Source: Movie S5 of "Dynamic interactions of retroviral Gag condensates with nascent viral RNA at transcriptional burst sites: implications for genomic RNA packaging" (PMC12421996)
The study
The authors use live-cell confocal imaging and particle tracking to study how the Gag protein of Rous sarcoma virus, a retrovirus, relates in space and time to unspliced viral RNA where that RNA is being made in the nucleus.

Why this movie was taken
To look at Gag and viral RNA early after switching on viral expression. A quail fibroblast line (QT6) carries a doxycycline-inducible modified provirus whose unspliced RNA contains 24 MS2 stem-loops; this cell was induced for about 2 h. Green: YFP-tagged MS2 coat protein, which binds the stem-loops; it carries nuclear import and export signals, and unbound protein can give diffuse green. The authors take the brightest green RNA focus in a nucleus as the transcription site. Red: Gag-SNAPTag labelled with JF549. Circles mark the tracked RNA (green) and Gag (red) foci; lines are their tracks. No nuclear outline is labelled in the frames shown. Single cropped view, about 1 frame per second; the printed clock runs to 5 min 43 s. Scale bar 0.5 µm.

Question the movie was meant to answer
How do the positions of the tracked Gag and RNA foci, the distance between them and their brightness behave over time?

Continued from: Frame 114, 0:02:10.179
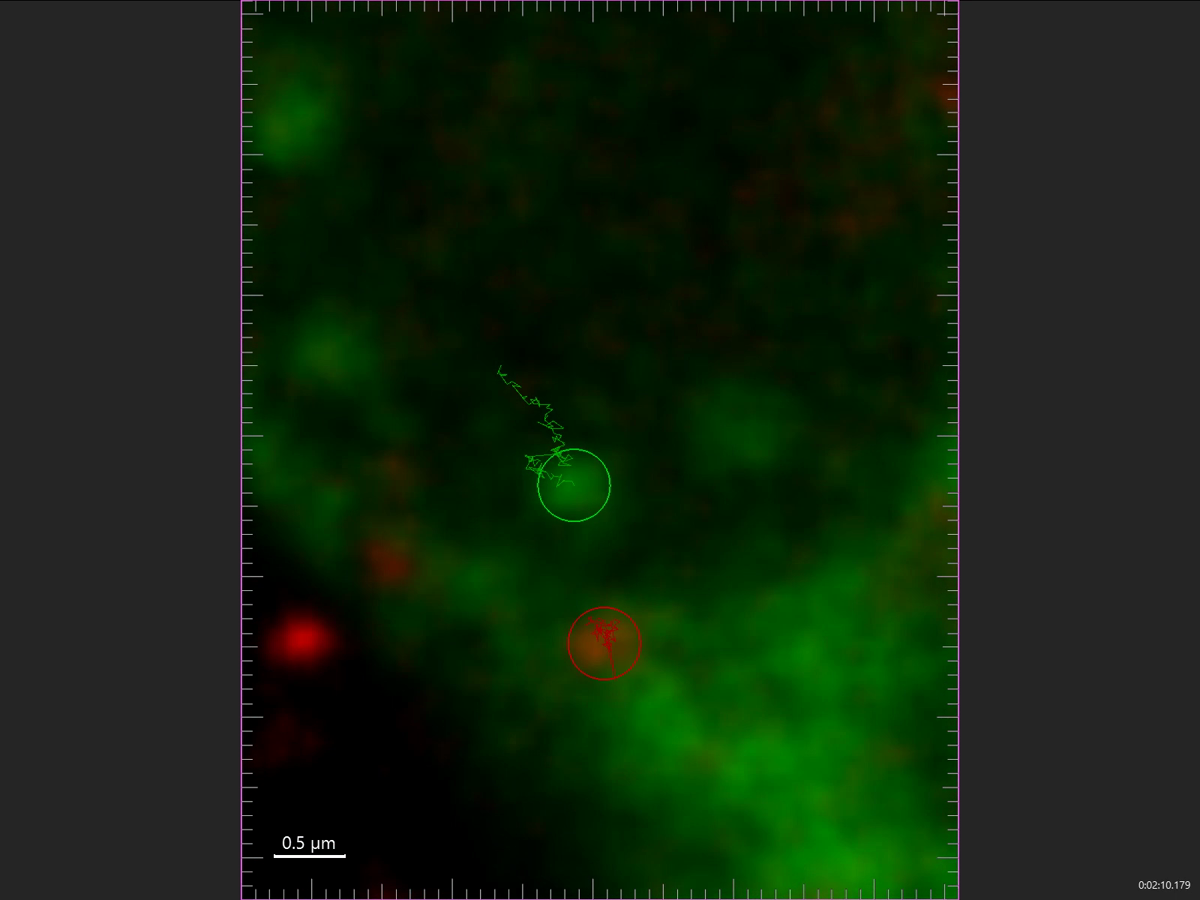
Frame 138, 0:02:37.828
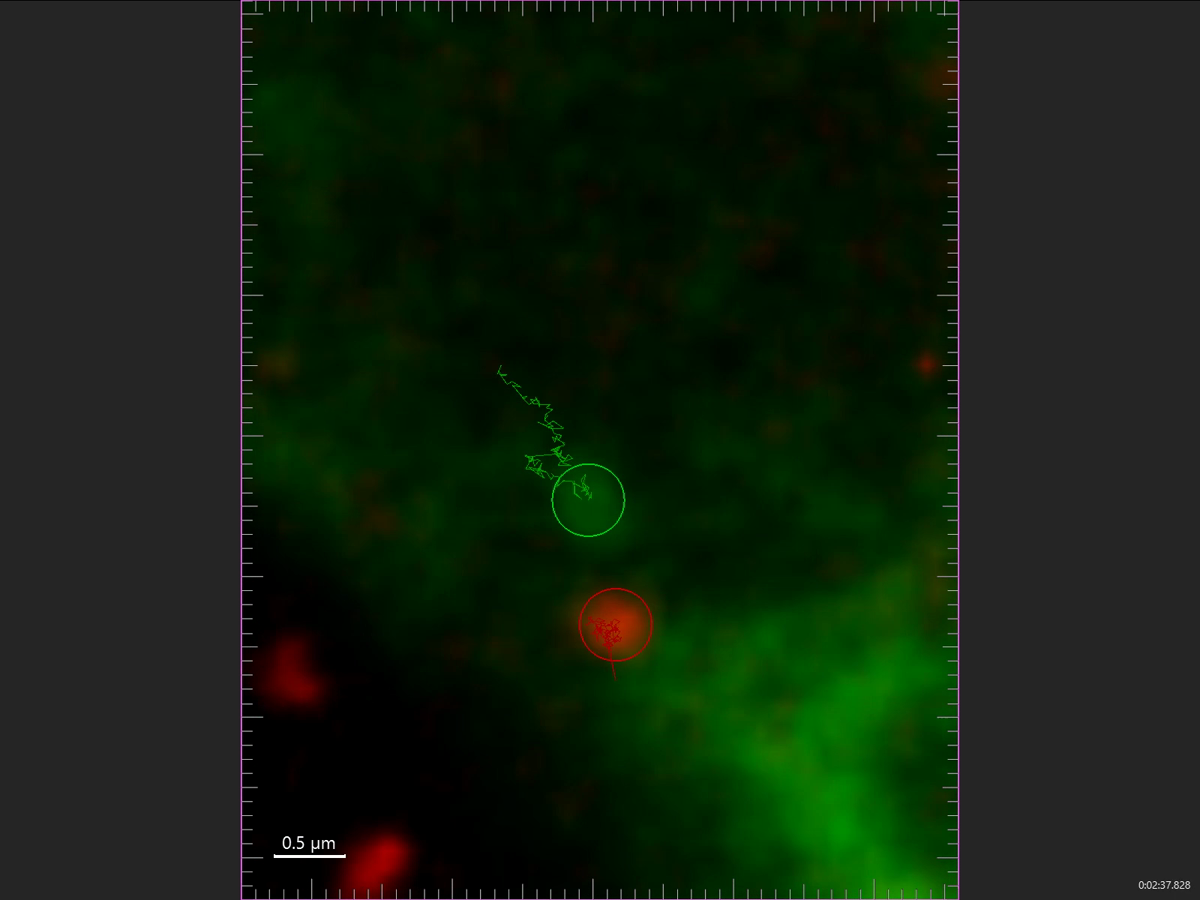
The RNA and Gag foci reach their closest separation so far, from about 1.1 to 0.9 µm, and for the first time Gag contributes as much as RNA. The pair hovers near 1.05 µm for most of the interval, and most of the closing comes in the last nine seconds. Gag's net step toward the RNA is only about 0.15 µm and gradual, as expected of a tethered particle whose anchor slowly shifts; active recruitment is not shown. My picture of Gag as nearly fixed therefore needs loosening.

The tracked RNA focus weakens by about a third and dips at the very end, but still stands clearly above the surrounding nuclear haze, so its position can be trusted. The untracked RNA focus and other coat-protein patches fade more. A depth change together with bleaching of the coat protein fits better than RNA release or transfer to Gag, which shows no matching coat-protein focus.

Other Gag bodies shift within a dark area lacking coat protein, possibly beyond the cell edge, so not all Gag here is nuclear.

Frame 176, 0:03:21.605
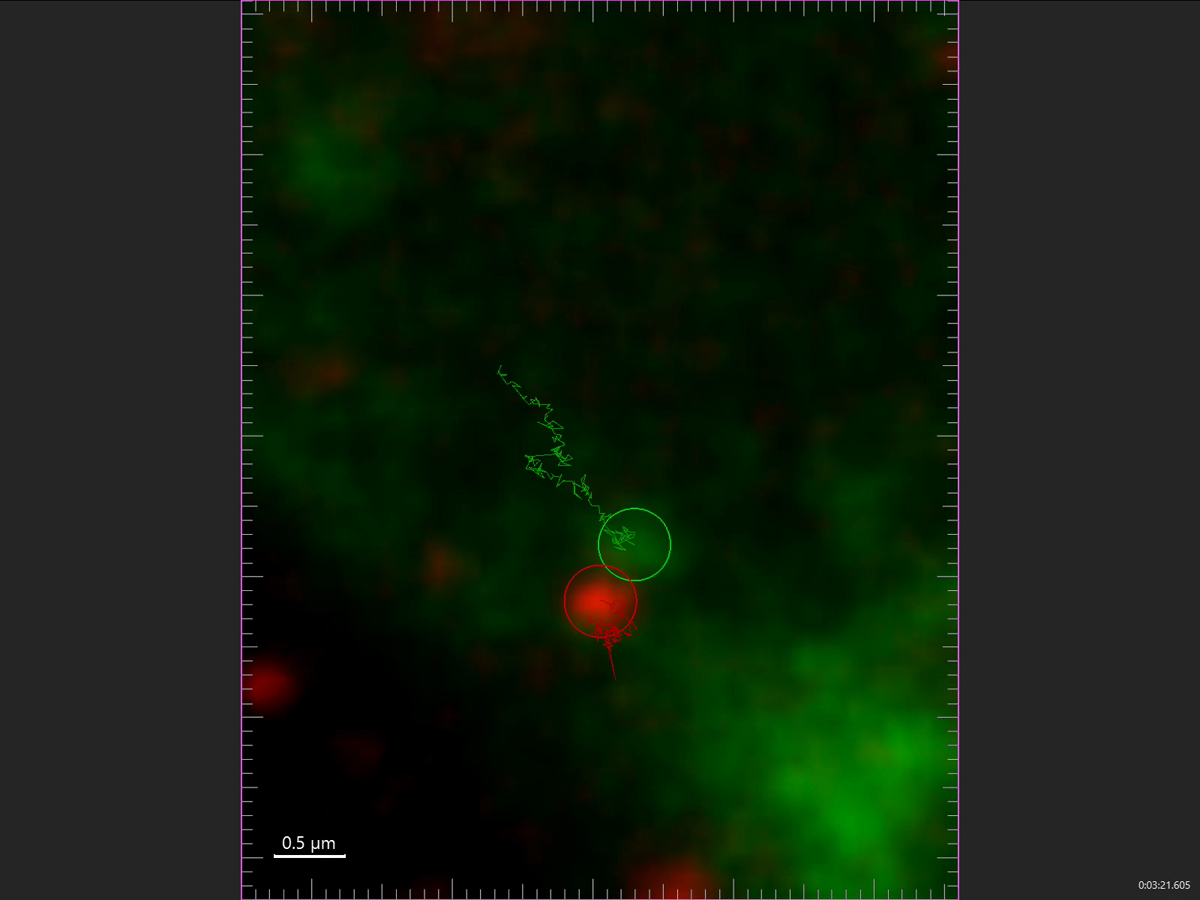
The RNA and Gag foci become close neighbours, their separation falling from about 0.9 to just under 0.5 µm, and then appear to settle. Nearly all the closing comes in the first 22 seconds, when the RNA focus moves about 0.4 µm. RNA then jitters locally while Gag edges about 0.25 µm toward its side, and the spacing stays near 0.5 µm. That could be early loose association, or two confined particles whose surroundings now lie together. Their signals remain resolvable, so binding is not shown.

The bright coat-protein border and the untracked RNA focus shift in the same direction as the tracked RNA and by a similar amount, so the nucleus itself probably carries the RNA. As the border moves it passes the Gag focus, which lay on it at the start and now sits at or just inside it. Gag may therefore have come to lie within the nuclear volume, or the nuclear edge may have slid over or under Gag held in thin cytoplasm; a single plane cannot separate these.

Gag dims midway, then ends brighter than it began; refocusing or added Gag could explain this. RNA has faded but remains a distinct focus, so the distance is still meaningful.

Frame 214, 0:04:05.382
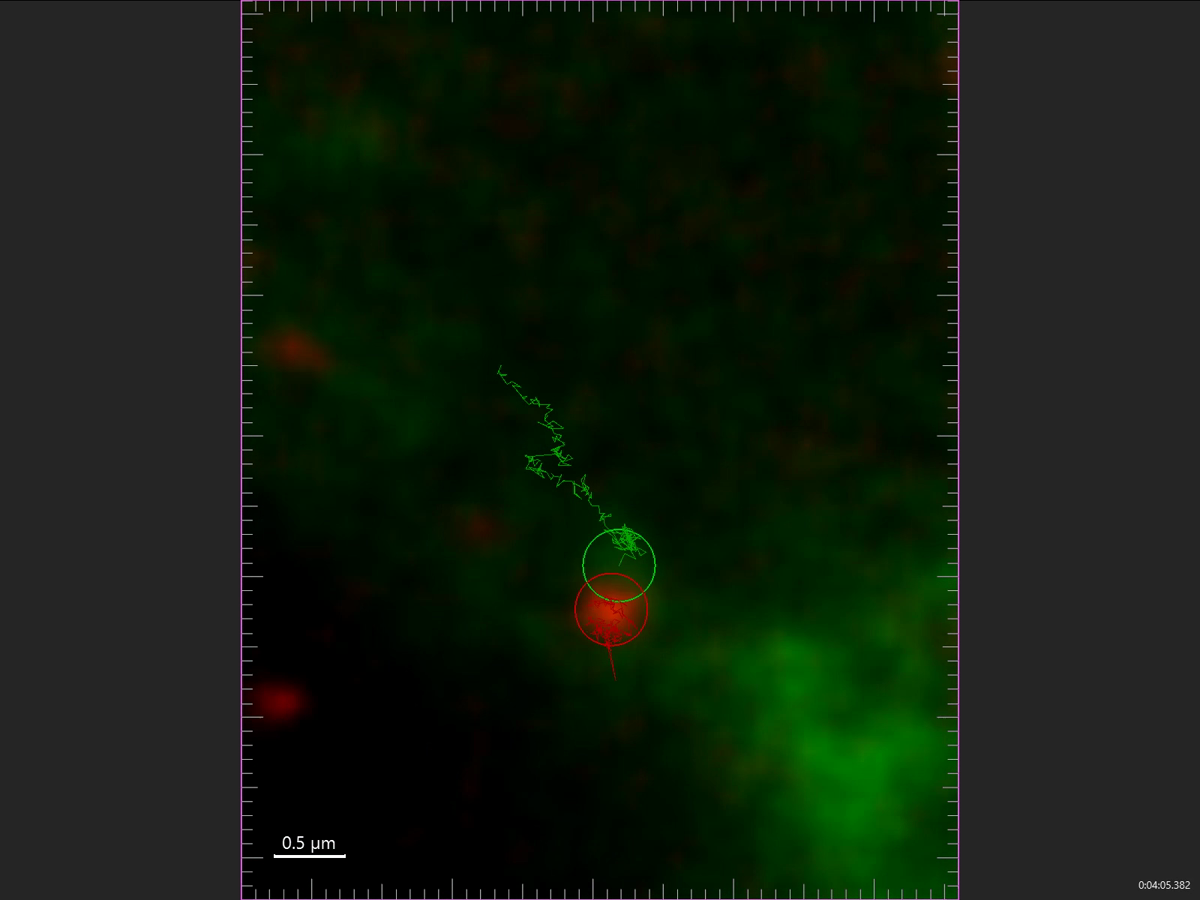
The RNA and Gag foci remain close neighbours, and their spacing now fluctuates instead of falling steadily. It opens to about 0.6 µm within six seconds, settles between about 0.4 and 0.5 µm, then drops to about 0.3 µm, the closest yet, at the very end. RNA makes most of that drop, with a step little larger than its usual jitter, so the step alone does not show capture.

Gag drifts just 0.1 µm overall, while other Gag bodies appear and vanish within seconds, two of them inside the coat-protein-rich region. The tracked Gag is therefore probably held locally. Prolonged proximity makes loose association more plausible, but the pair's small steps are not matched, so two particles in one crowded neighbourhood explain it equally well.

Gag stays bright after one brief dip near the start. The RNA focus is at less than half its original strength but still well above the nuclear haze. The haze has dimmed too, so bleaching probably accounts for much of the loss. Since 0.3 µm is close to the width of the Gag focus itself, contact cannot be read from this spacing.

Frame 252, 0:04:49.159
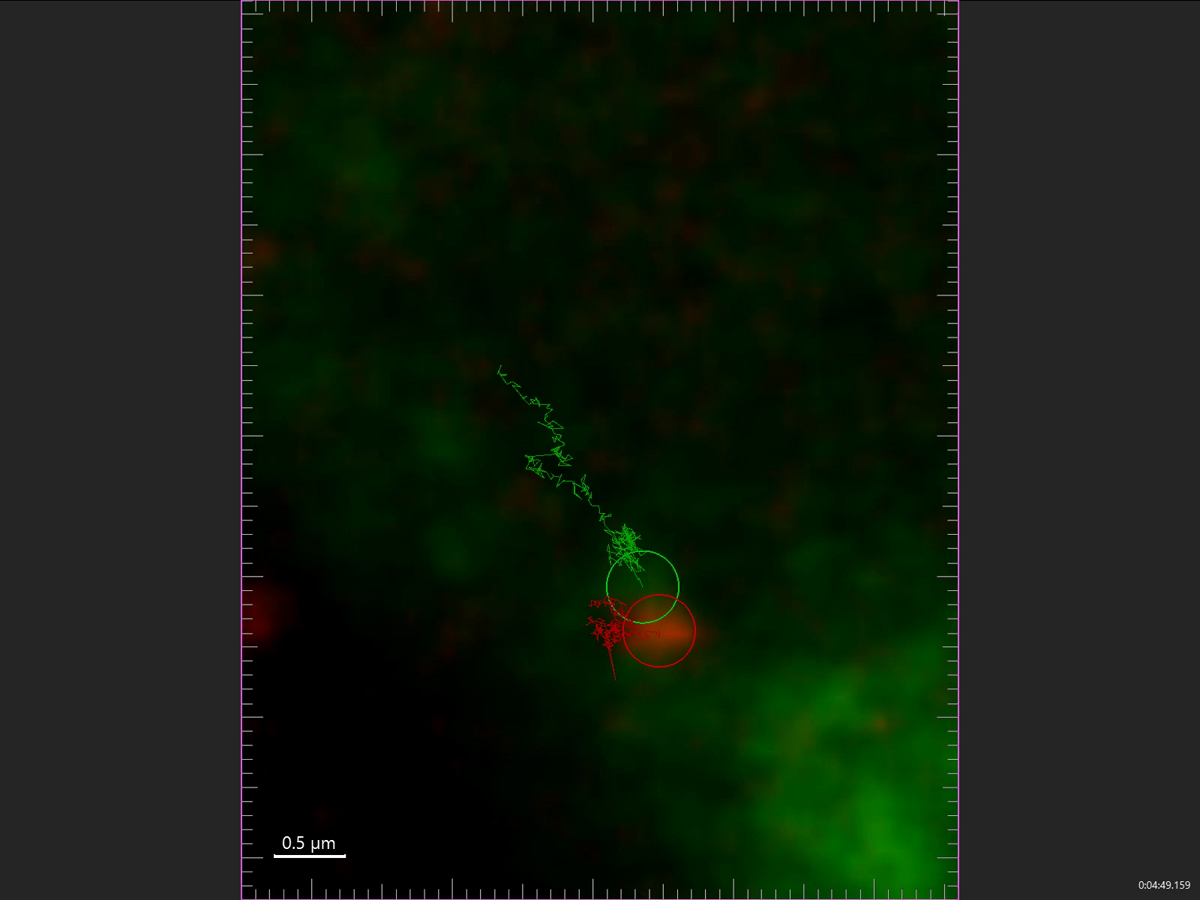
The RNA and Gag foci separate again and then re-approach, so the 0.3 µm approach in my last note was not a capture. Within about seven seconds the spacing is back near 0.5 µm. It fluctuates between 0.4 and 0.6 µm for some 30 seconds, then falls to about 0.33 µm as RNA steps toward Gag. Since the last such step reversed, this one could be jitter.

What is new is that Gag loosens. After about 15 quiet seconds it drifts some 0.3 µm sideways, toward the coat-protein-rich region, and RNA drifts about half as far the same way. That partial sharing suits two particles in one moving neighbourhood, or a loose association, better than a rigid complex.

Gag stays bright through most of the drift, then dims in the last eight or nine seconds and partly recovers in a stretched shape. Its coat-protein overlap rises slightly, which could be bound RNA but may simply be the edge of the nearby RNA focus or haze. RNA is faint but still a definite focus; it brightens a little as the pair is farthest apart, then weakens again.

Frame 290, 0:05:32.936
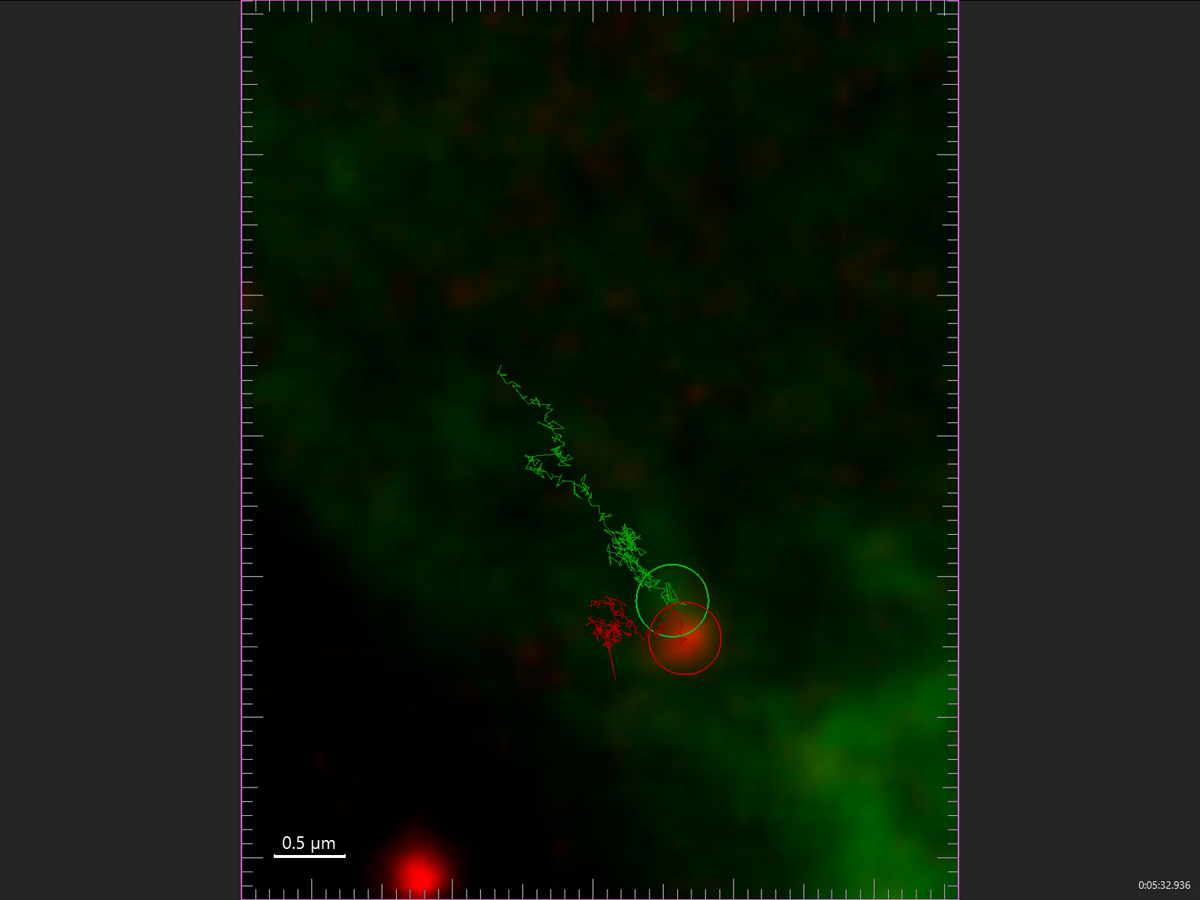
The RNA and Gag foci now overlap for the first time. Their spacing reopens to about 0.46 µm within seven seconds, then shrinks in fits to about 0.11 µm near 5:20, the closest yet, and stays under 0.2 µm for most of the next few seconds. Both foci are 0.3 to 0.4 µm wide, so they are superimposed at that moment, and coat protein at the Gag position rises above its surroundings. The overlap does not last: the pair reopens to 0.3-0.4 µm and ends near 0.28 µm. Brief binding and release would look like this, and so would two particles jittering past each other.

Both drift about 0.2 µm toward the coat-protein-rich region, yet individual moves still do not match; at one point the two shift in opposite directions. Loose association has become more plausible, but a common carrier, such as chromatin or the nucleus, would also give matched net drift with independent jitter.

Gag dims and recovers twice, ending bright and compact, which suggests movement through the focal plane rather than Gag being lost and rebuilt. The closest approach falls in a dim phase, so its exact value is uncertain. RNA is weak but still above the nuclear haze.

A brighter Gag body enters the area lacking coat protein, probably outside the cell, and stays far from the pair.

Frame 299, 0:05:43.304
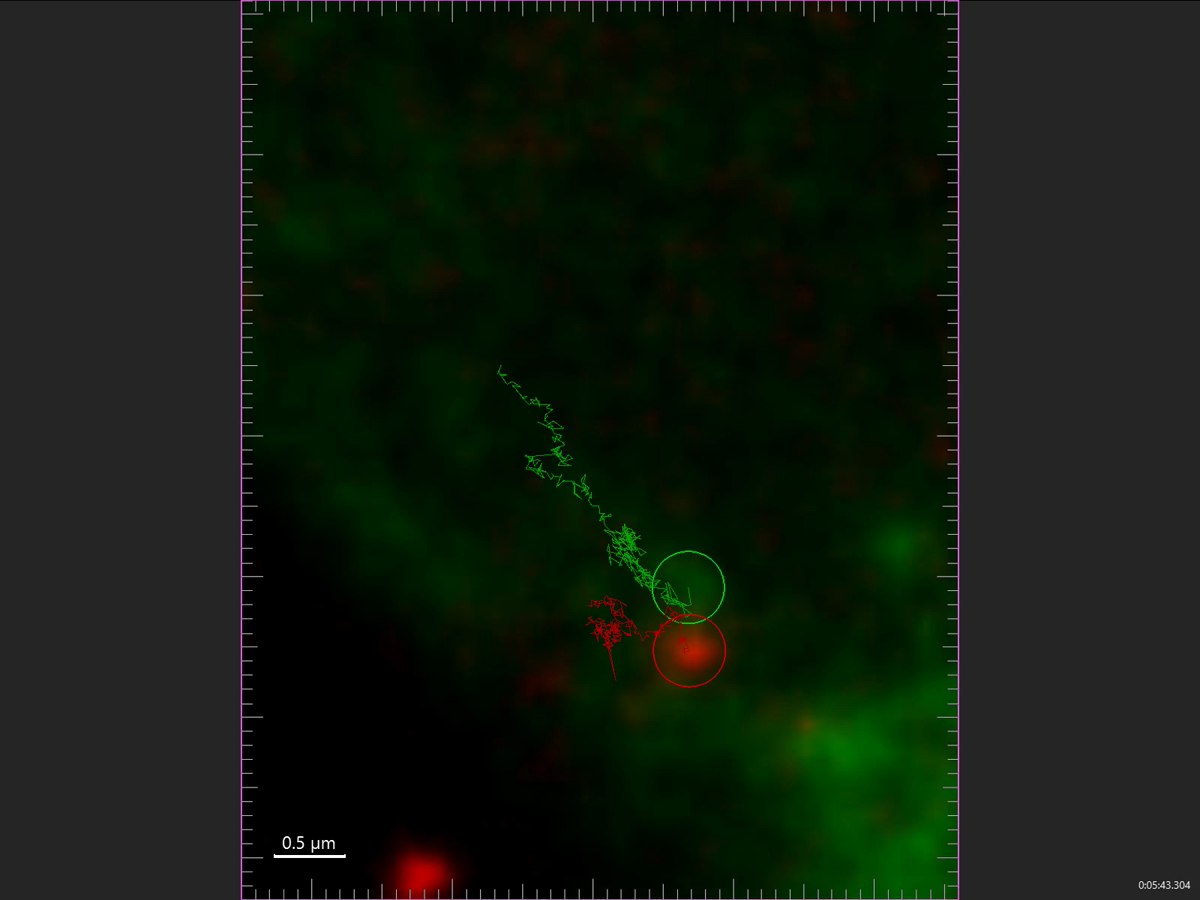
The RNA and Gag foci overlap once more and then part, so the movie ends with repeated brief contact but no demonstrated stable complex. Within about four seconds RNA steps toward Gag and the spacing falls from 0.28 to roughly 0.13 µm, almost as close as near 5:20. Coat protein at the Gag position rises for about three seconds and drops again as the spacing reopens to about 0.3 µm and ends near 0.44 µm. Gag shifts only about 0.1 µm. Transient binding and release is possible, but jitter within a shared neighbourhood explains it equally well. Gag flickers in brightness as the pair separates, with no sign of assembly on RNA.

The untracked RNA focus reappears about 1.5 µm from the tracked one, at the same spacing and bearing as when last clearly seen, near 3:20. The two RNAs have thus been carried together through the late drift as well, most simply by the nucleus.

Over the whole movie, separation falls from about 2 to 0.4 µm, mainly because RNA travels about 2 µm while Gag shifts roughly 0.5 µm. Gag begins outside the coat-protein border and ends inside it, so it now lies over, under or within the nucleus. RNA fades as the haze does, largely through bleaching, without being lost.

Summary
The integrated provirus produces unspliced RNA that serves as both Gag's mRNA and the viral genome. Gag is known to enter the nucleus and bind this RNA through nucleocapsid, so it could select genomes where they are made.

At 0:00 an RNA focus and a compact Gag focus lie about 2 µm apart. RNA drifts toward Gag, reaching about 1.4 µm by 0:39 and 1.1 µm by 2:10, while Gag stays confined. A second RNA focus and the coat-protein border around the dim area move a similar distance the same way, so the nucleus probably carried the RNA. Separation falls to about 0.5 µm by 3:21, as that border passes Gag. It then fluctuates between about 0.3 and 0.6 µm until two brief overlaps, 0.11 µm near 5:20 and 0.13 µm near 5:36. After about 4:20 both drift toward the coat-protein-rich region, yet their individual steps do not match. They end 0.44 µm apart. RNA fades steadily but stays above the nuclear haze, whereas Gag dims and recovers repeatedly, mostly as focus changes would produce.

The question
This movie answers it partly. Separation falls from about 2 to 0.44 µm (0:00, 0:39, 2:10, 4:05, 5:43), mainly because RNA travels about 2 µm while Gag shifts about 0.5 µm. From about 3:21 the pair stays within roughly 0.6 µm. The foci overlap for a few seconds at a time near 5:20 and 5:36, when coat protein at Gag also rises, then part again. That permits transient association, but two confined particles jittering in one place would do the same, and overlap at this resolution is not binding. Brightness gives no evidence of lasting transfer: RNA weakens along with the diffuse coat protein, which points to bleaching, and Gag gains no persistent coat-protein focus. The tracked RNA starts only slightly brighter than its neighbour but is clearly the brighter of the two after about 1:16. That fits the authors' criterion for the transcription site, although the crop may not show the whole nucleus.

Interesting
1. The two RNA foci keep about 1.2-1.5 µm apart throughout, and after being lost from view the neighbour reappears near 5:40 at the same spacing and bearing as at 3:20. Most of the "approach" is therefore probably nuclear motion. I am fairly confident. Labelling histone H2B and subtracting nuclear motion would test this.

2. Relative to the coat-protein border, it is Gag that changes side: it starts about 1 µm outside, lies on the border around 2:10-2:40, and ends inside. In a companion movie with the nucleus stained, the coat-protein-rich haze lies outside the nucleus, so this border is probably the nuclear edge. Gag could have entered the nucleus, or the nucleus could have slid over Gag held in cytoplasm above or below it. My confidence is moderate for the crossing in projection and low for entry. Lamin or nucleoporin labelling with fast z-stacks would decide.

3. The tracked Gag stays confined while another Gag body reappears nearly 1 µm farther off within seconds (by 1:36), and others occupy areas lacking coat protein. Gag may exist in tethered and mobile populations. My confidence is low to moderate, because focus changes can mimic movement. Three-dimensional tracking of wild-type and nucleocapsid-mutant Gag would test whether RNA binding causes confinement.

